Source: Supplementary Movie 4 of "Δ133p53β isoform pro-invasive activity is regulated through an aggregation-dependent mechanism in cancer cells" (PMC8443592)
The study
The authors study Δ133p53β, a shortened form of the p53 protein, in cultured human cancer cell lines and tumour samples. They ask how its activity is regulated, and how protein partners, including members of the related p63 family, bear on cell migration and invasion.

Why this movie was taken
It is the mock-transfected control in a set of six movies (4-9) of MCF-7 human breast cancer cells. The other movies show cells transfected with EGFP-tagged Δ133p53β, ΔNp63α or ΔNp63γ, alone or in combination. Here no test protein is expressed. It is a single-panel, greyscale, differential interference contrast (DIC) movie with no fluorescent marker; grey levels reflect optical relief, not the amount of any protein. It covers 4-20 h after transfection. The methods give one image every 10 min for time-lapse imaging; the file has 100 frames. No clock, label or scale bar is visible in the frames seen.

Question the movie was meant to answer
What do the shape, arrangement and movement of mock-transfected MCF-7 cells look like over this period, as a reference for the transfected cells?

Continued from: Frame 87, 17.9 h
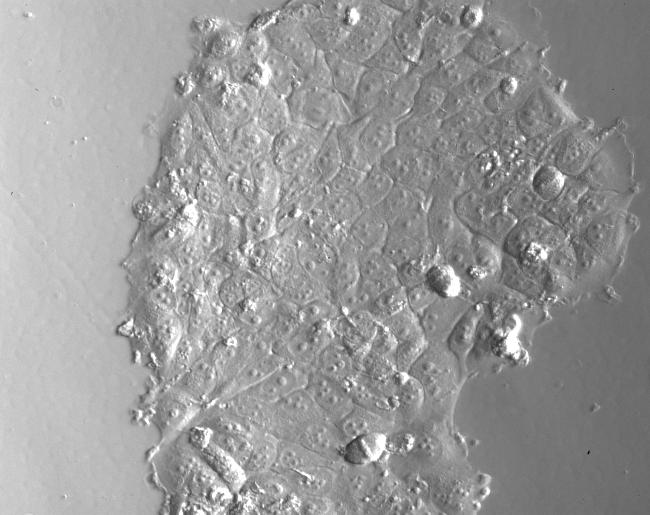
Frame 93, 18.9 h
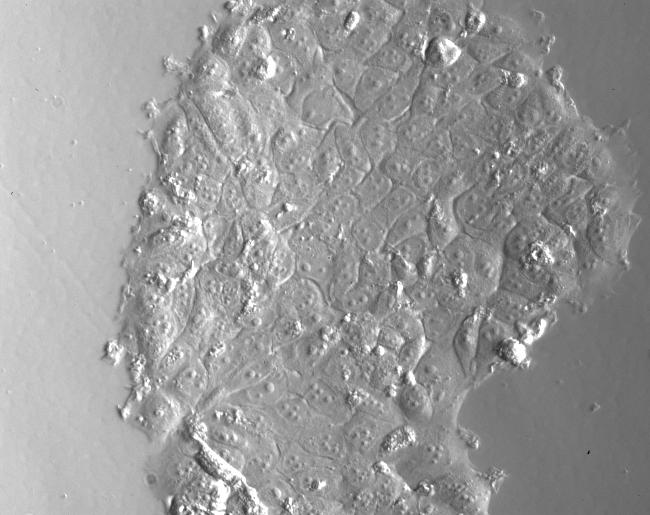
The sheet completes its three suspected divisions, and the daughters spread at different rates. By 18.1 h the cell toward the right tip, the two-toned body right of centre and the lower-group cell have each become two bodies, confirming mitosis in all three. The first two pairs sink almost flush by 18.2 h. In the lower group, one daughter flattens while the other stays spherical, settling only by about 18.5 h, so re-adhesion probably depends on local contacts as well as mitotic exit.

Near the upper left border, a cell domes at 18.2 h and flattens by 18.5 h without resolved daughters. In the upper right, another domes at 18.5 h and is a steep, faceted body at 18.9 h, perhaps starting to cleave.

At the left of the waist, the taut ridge loses its reach to the border by 18.4 h, probably as its anchor releases. The rod-shaped cell narrows and roughens, suggesting continued contraction or damage rather than mitosis. The right tip's margin becomes spiky, perhaps with retraction fibres or filopodia. No attached cell clearly migrates away.

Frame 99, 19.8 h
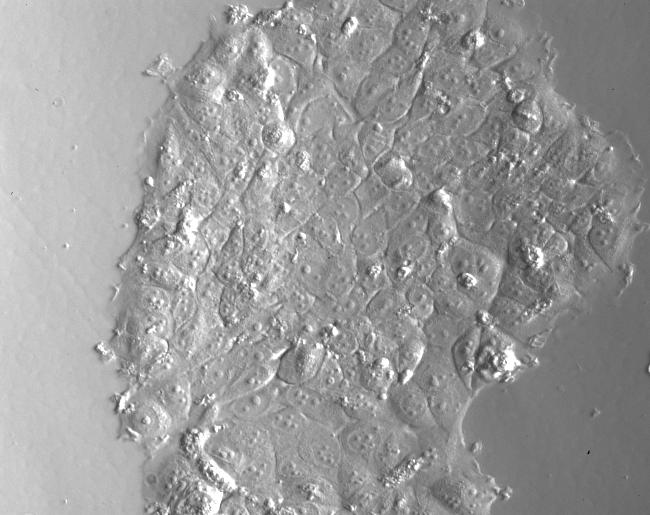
The sheet is still dividing near the end of the period, with several neighbours entering mitosis almost together. The steep upper-right cell becomes a smooth sphere by 19.0 h, appears as paired bodies by 19.4 h and is nearly flush by 19.8 h, confirming mitosis. Right of centre, one cell domes at 19.2 h and is spherical by 19.4 h. By 19.8 h only a small peak remains above a flatter cell, probably rapid cleavage and re-adhesion, although its daughters are not resolved. Its neighbour rounds by 19.5 h and looks lobed at 19.8 h, perhaps cleaving.

A rounded cell nearer the right border shows a line across its middle, either a metaphase plate or an early furrow. Two more cells, at the upper left and waist, have rounded up or domed.

The rod-shaped cell shortens and becomes beaded, favouring damage over simple squeezing. Across the movie, then, these mock-transfected cells remain a cohesive island: they divide, ruffle and sometimes die, but none clearly migrates away.

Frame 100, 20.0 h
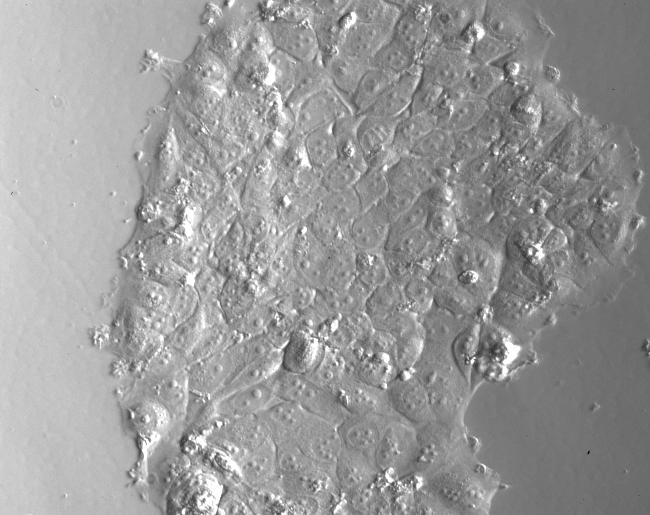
The sheet ends the period still moving cells through mitosis, while one border cell contracts. The lobed cell right of centre and the rounded cell at the upper left have both sunk almost flush, which suggests quick re-adhesion after division, though their daughters are not clearly resolved. The cell near the right border loses its smooth dome and midline without separating clearly, so its outcome stays open. At the waist, the domed cell becomes steeper and grooved, either in mitosis or starting to cleave.

At the lower left margin, a broad, flat cell draws up into a mound with a bright tapered tail along the border. Its nucleolus-like spot remains visible, so border retraction against a persistent adhesion is likelier than mitotic rounding, since nucleoli normally disassemble by metaphase. The beaded rod nearby breaks into lower, irregular pieces, which strengthens the case for damage.

The island stays cohesive, with no attached cell clearly migrating away.

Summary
These mock-transfected MCF-7 cells behave as a cohesive, proliferating epithelial island, probably because E-cadherin junctions couple neighbouring cells, although no junction protein is labelled. From 4 to 20 h, spread cells repeatedly round up, cleave and re-spread, and roughly 30 or more cleavages can be resolved. Most take about an hour or less, and daughters often settle into the sheet within 10–30 minutes. Divisions are most frequent around 10–13 h, with about 13 cleavages, and recur to the end. A central cell that rounded at about 7.2 h divided only at 10.1 h, and a lower right border cell rounded at about 9.9 h divided only at about 12.6 h.

Several cells are probably lost. Two contracted and blebbed by 7.9 h without re-spreading, an upper-border cell had shrivelled by 7.1 h, and an upper-left border cell contracted to a refractile body at 13.4 h. The last two remain as compact bodies on the sheet to the end. A rod-shaped cell at the waist became beaded and broke up by 20 h. MCF-7 cells lack caspase-3 (PMC2376174), so classical apoptosis should not be assumed.

The border protrudes and retracts throughout, presumably through actin assembly and actomyosin tension. The deep upper-left notch is largely filled by 9.0 h. Over the movie the island's visible area grows by nearly 40% and the waist becomes almost twice as wide, with parts of the border advancing by about two rounded-cell diameters. Growth, spreading and collective advance could all contribute. A raised mound at the waist around 15–16 h sank again after one of its cells divided at about 16.1 h, so local crowding or contraction was partly reversible.

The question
The movie answers the question clearly for one island in one field. The cells stay closely apposed, with nucleoli visible in many and thin lamellae at the free border. They shift within the sheet and change its outline, but no attached cell clearly migrates away. The 4.0, 9.0, 12.1, 15.6 and 20.0 h frames show this cohesion, and the 9.0 and 12.1 h frames show rounded or dividing cells against it.

The answer is partial for movement. The outline could be measured, but single cells were not tracked, parts of the island lie outside the field, and the field drifts slightly in the first hour. The movie tests neither invasion nor any isoform's effect. Outward movement of the border as a connected sheet belongs to the control, so border advance, rounding or ruffling alone should not be read as individual migration in the transfected cells.

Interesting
1. Mitotic duration varies from about half an hour to nearly three hours, and two cells were delayed by more than two and a half hours. The central cell's daughters were never resolved after re-spreading, so furrow regression is possible. The delays are fairly certain; a checkpoint cause is a guess. H2B and membrane reporters, with a low dose of an Mps1 inhibitor, would test both.

2. The island fills its concave borders and nearly doubles its waist. Tension along curved edges, lamellar spreading or growth pressure could drive this. The shape change is clear, the mechanism is not. Tracking cells and traction forces, with myosin II or Arp2/3 inhibition or a division block, would separate them.

3. Neighbouring cells often divide close together in time, as at 10–11 h and 19–20 h. Shared ancestry or local mechanical cues could synchronise them, but chance is quite plausible and my confidence is low. Lineage tracking with a FUCCI cell-cycle reporter, compared with randomised division times, would test it.

